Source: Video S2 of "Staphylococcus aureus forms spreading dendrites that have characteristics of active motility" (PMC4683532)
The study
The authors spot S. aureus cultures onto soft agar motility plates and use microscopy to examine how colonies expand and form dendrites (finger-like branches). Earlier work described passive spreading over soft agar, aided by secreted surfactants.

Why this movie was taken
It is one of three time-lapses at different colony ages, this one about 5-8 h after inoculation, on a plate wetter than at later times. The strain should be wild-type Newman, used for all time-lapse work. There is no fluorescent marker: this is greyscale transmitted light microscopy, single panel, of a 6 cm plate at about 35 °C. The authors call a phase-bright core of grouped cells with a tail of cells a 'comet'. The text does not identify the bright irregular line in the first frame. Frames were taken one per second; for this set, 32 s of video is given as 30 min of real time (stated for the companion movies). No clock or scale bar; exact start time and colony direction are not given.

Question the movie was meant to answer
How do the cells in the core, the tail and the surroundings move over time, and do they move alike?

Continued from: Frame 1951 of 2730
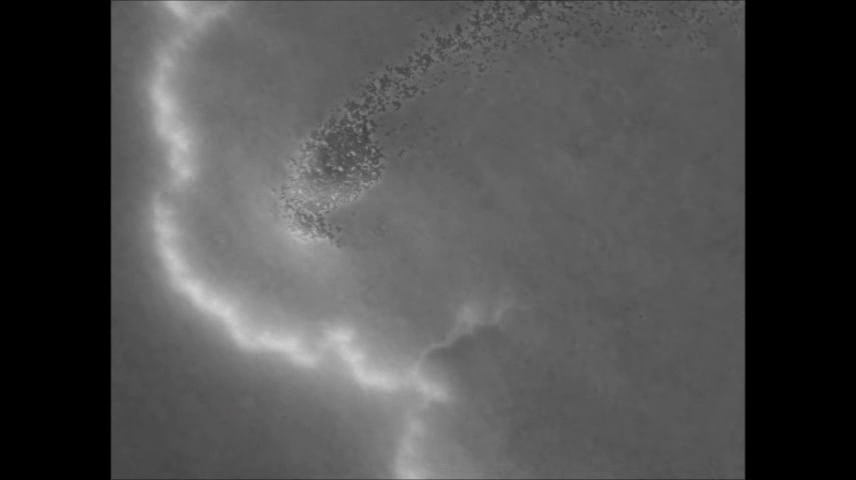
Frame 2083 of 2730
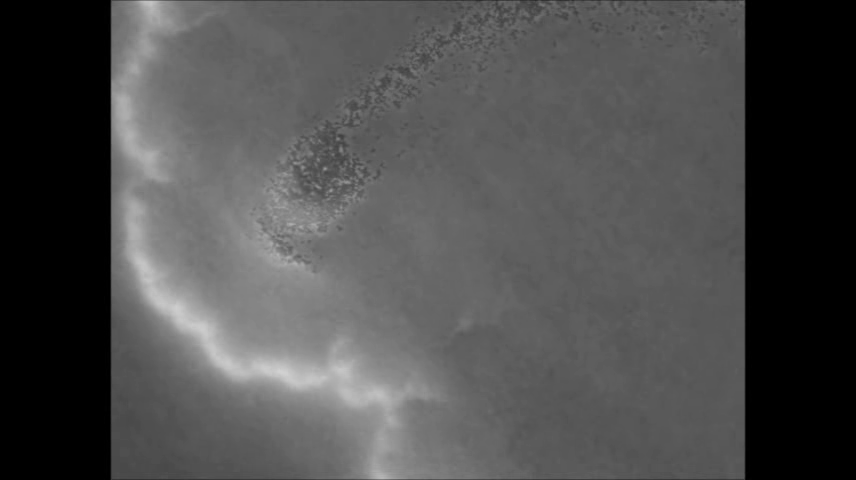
The comet core keeps creeping along its diagonal as one group, by about a third of its width, while tail clumps hold their places. Its former rear narrows to a neck of sparse cells, and a few cells are also left along one flank. The faint cells beside the forward point's earlier position are no longer clear, so my suggestion that this point sheds cells is weaker. The two faint clumps on the open surface keep drifting toward the trail and have nearly reached it, which strengthens the case for a sideways current there.

The pocket between the two lobes now closes. Its bright border fades first near the outer front, then further in, until only a small remnant is left and the dark strip blends into its surroundings. Fluid has probably filled the inlet and levelled, joining the lobes well away from the visible core cells. This supports film merging as one way the margin is shaped.

The outer edge advances about as far as the core, so they stay coupled. Facing the core, the line remains broken, with a backward spur at the offset, so recesses keep forming there while older ones heal.

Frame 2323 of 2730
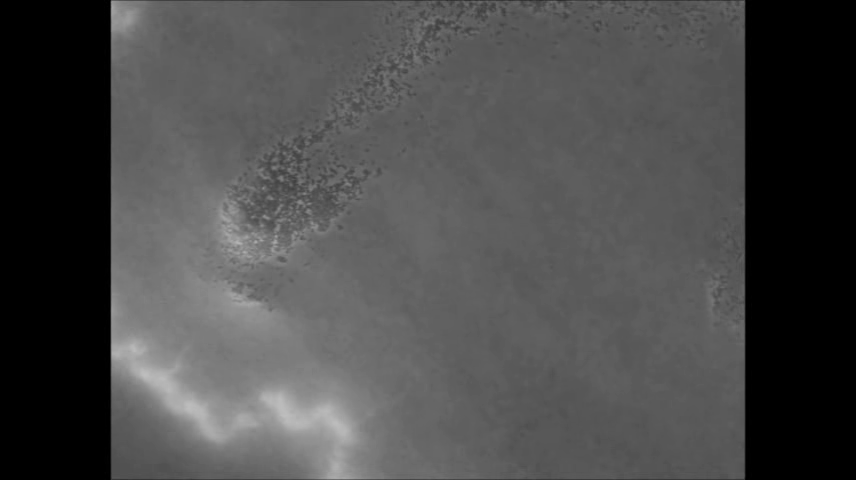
Fluid moving sideways now disturbs the trail, and cells that had stayed put for minutes are set in motion. A faint band and the small drifting clumps reach the trail from its open side, and settled cells on that edge are swept along as they arrive. Cells on the opposite edge stream away across the trail's axis, so that edge spreads outward. Other clumps stay fixed, so attachment varies from cell to cell. A surfactant or fluid wave from the side would explain this better than growth or shedding.

The core holds together better, moving a little over half its width along its diagonal with its leading rim sharper again, while cells on its trailing flank stay put. Its forward point separates across a widening gap of sparse cells and keeps advancing as a small group with its own bright edge. Cohesion has probably failed where these parts move at different rates.

A second grainy group with a bright leading edge enters from the same open side, heading across toward the trail rather than with the first comet. It may be another comet or a raft of cells carried in the current.

The film edge advances about as far as the core, and the old pocket's remnant disappears.

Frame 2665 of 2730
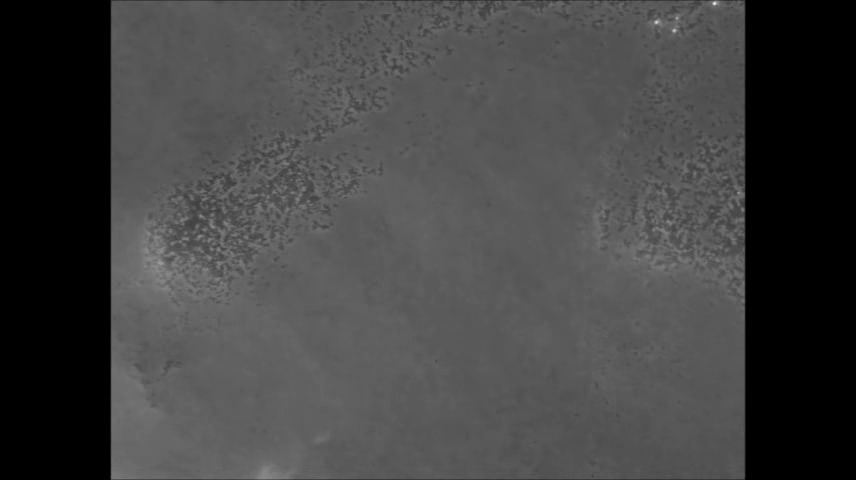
The sideways current is dispersing the tail far more than the core. Loose trail cells stream across the trail's axis, and this stretch widens by about two-thirds, although many clumps near its upstream edge stay fixed. The core also responds, but as a body: its leading part advances by roughly three-quarters of its width or slightly more, and its heading swings from the diagonal toward the direction of the current. Its rear-flank clumps stay fixed, so it stretches and thins, and its rim becomes grainy again. The core's cells are therefore held together, or to the agar, more firmly than those in the tail. In other work, added fluid likewise pushed tail cells away but left comet heads in place (PMC5501909).

The detached small group keeps to the diagonal, moves faster than the core, loses its bright edge and splits, perhaps because too few cells remain to hold it together or keep a fluid cap.

The second group comes further into view, broad and dense behind a thin leading band, and heads steadily toward the trail faster than the core. Bright specks of unknown identity beside it drift the same way at similar speed, so both are probably carried by the current.

The film edge has nearly left the view, now clearly outrunning the core.

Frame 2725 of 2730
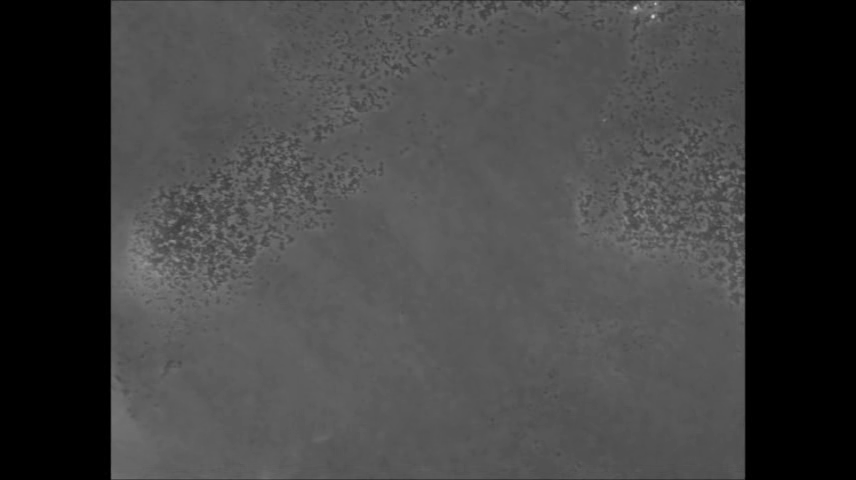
The system ends with its tail dispersing sideways while the core still holds as a dense group. The older trail keeps spreading along its downstream edge and is now nearly twice as wide as before the current reached it, with fixed clumps and mobile cells lying side by side. The core creeps on by about a sixth of its width, now heading nearly with the current instead of along its old diagonal. Its front pulls away from rear-flank clumps that stay fixed, so it keeps stretching.

The small detached group shows sorting within a few cells: its leading arc moves further than the core does, while one clump stays exactly in place. Clumps probably become stranded when they catch on the agar or the fluid beneath them thins.

The second group and its bright specks shift together in direction and distance, about twice as far as the core, and the group keeps its shape. This strengthens the case for local flow carrying both.

Overall, cells do not move alike. Loose cells follow the current, stuck ones stay, and the core resists dispersal but is bent. Passive transport with uneven sticking could explain much of this, but these frames cannot exclude force generated within the core.

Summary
S. aureus cells advance over wet soft agar as a cohesive comet core that leaves cells behind, while a bright line, probably the edge of a surfactant or fluid film, spreads ahead. Late in the movie a sideways current disperses the tail. At one frame per second the movie spans about 45 min. Until frame 793 (13 min) the core creeps forward steadily and its tail clumps stay put. By frame 1621 (27 min) it has turned onto a diagonal, recorded by its curved trail, and slowed by about a third. The core's rim loosens around frames 1759-1861 (29-31 min). Film lobes meanwhile merge around an inlet, which closes by frame 2083 (35 min). Faint clumps drift in from one side from about frame 1770 (30 min). From about frame 2150 (36 min) settled tail cells are swept across the trail. By frame 2323 (39 min) a small group has detached and a second cell group enters from the same side. By the end the trail, at one place measured, is nearly twice as wide, while the core stays dense but stretched and turned. Secreted surfactants probably aid wetting, but they are not visible here.

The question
The cells do not move alike. For most of the movie the core travels as a group while recognisable tail clumps hold their places. Apparent backward jumps at frames 799 and 1759 are field moves. The surroundings are not still: a dark patch, probably cells, moves beside the comet (frames 1393-1705), and later clumps, specks and a second group cross the surface toward the trail, faster than the core. When this current arrives, many tail cells are carried off sideways and others stay stuck, while the core holds together and only bends its course. This agrees with the authors' legend, which describes a surfactant wave entering at right angles and moving tail cells more readily than the comet head. In the companion movie of an older comet on a drier plate, only the core and the cells just behind it move. The movie does not show whether fluid flow or force within the core drives the comet's own advance.

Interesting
First, the bright line reaches each place before the core, about six minutes ahead by frame 1525, and the gap grows by about half between frames 1141 and 1951. A surfactant film may prepare the agar for cells; other work describes comets moving out into a surfactant ring around the colony (PMC5501909). The order is certain, the line's identity only probable. Surfactant-deficient (phenol-soluble modulin) mutants and a fluid dye would test it.

Second, neighbouring film lobes meet and close an inlet away from visible core cells (frames 1861-2083). Fluid merging could therefore help shape the margin before cells arrive. I am fairly confident of the closure, less of its effect on dendrites. Height mapping of the film, followed by later imaging of the same site, would test it.

Third, the sideways current acts as a natural test of adhesion (frames 2150-2725). Tail cells disperse, while the core resists but loses a small group and stretches. Firmer attachment or slime in the core is a likely cause, but a guess here. Tracking fluorescent cells alongside inert beads, on wetter and drier agar and with adhesion mutants, could separate drag, sticking and active force.

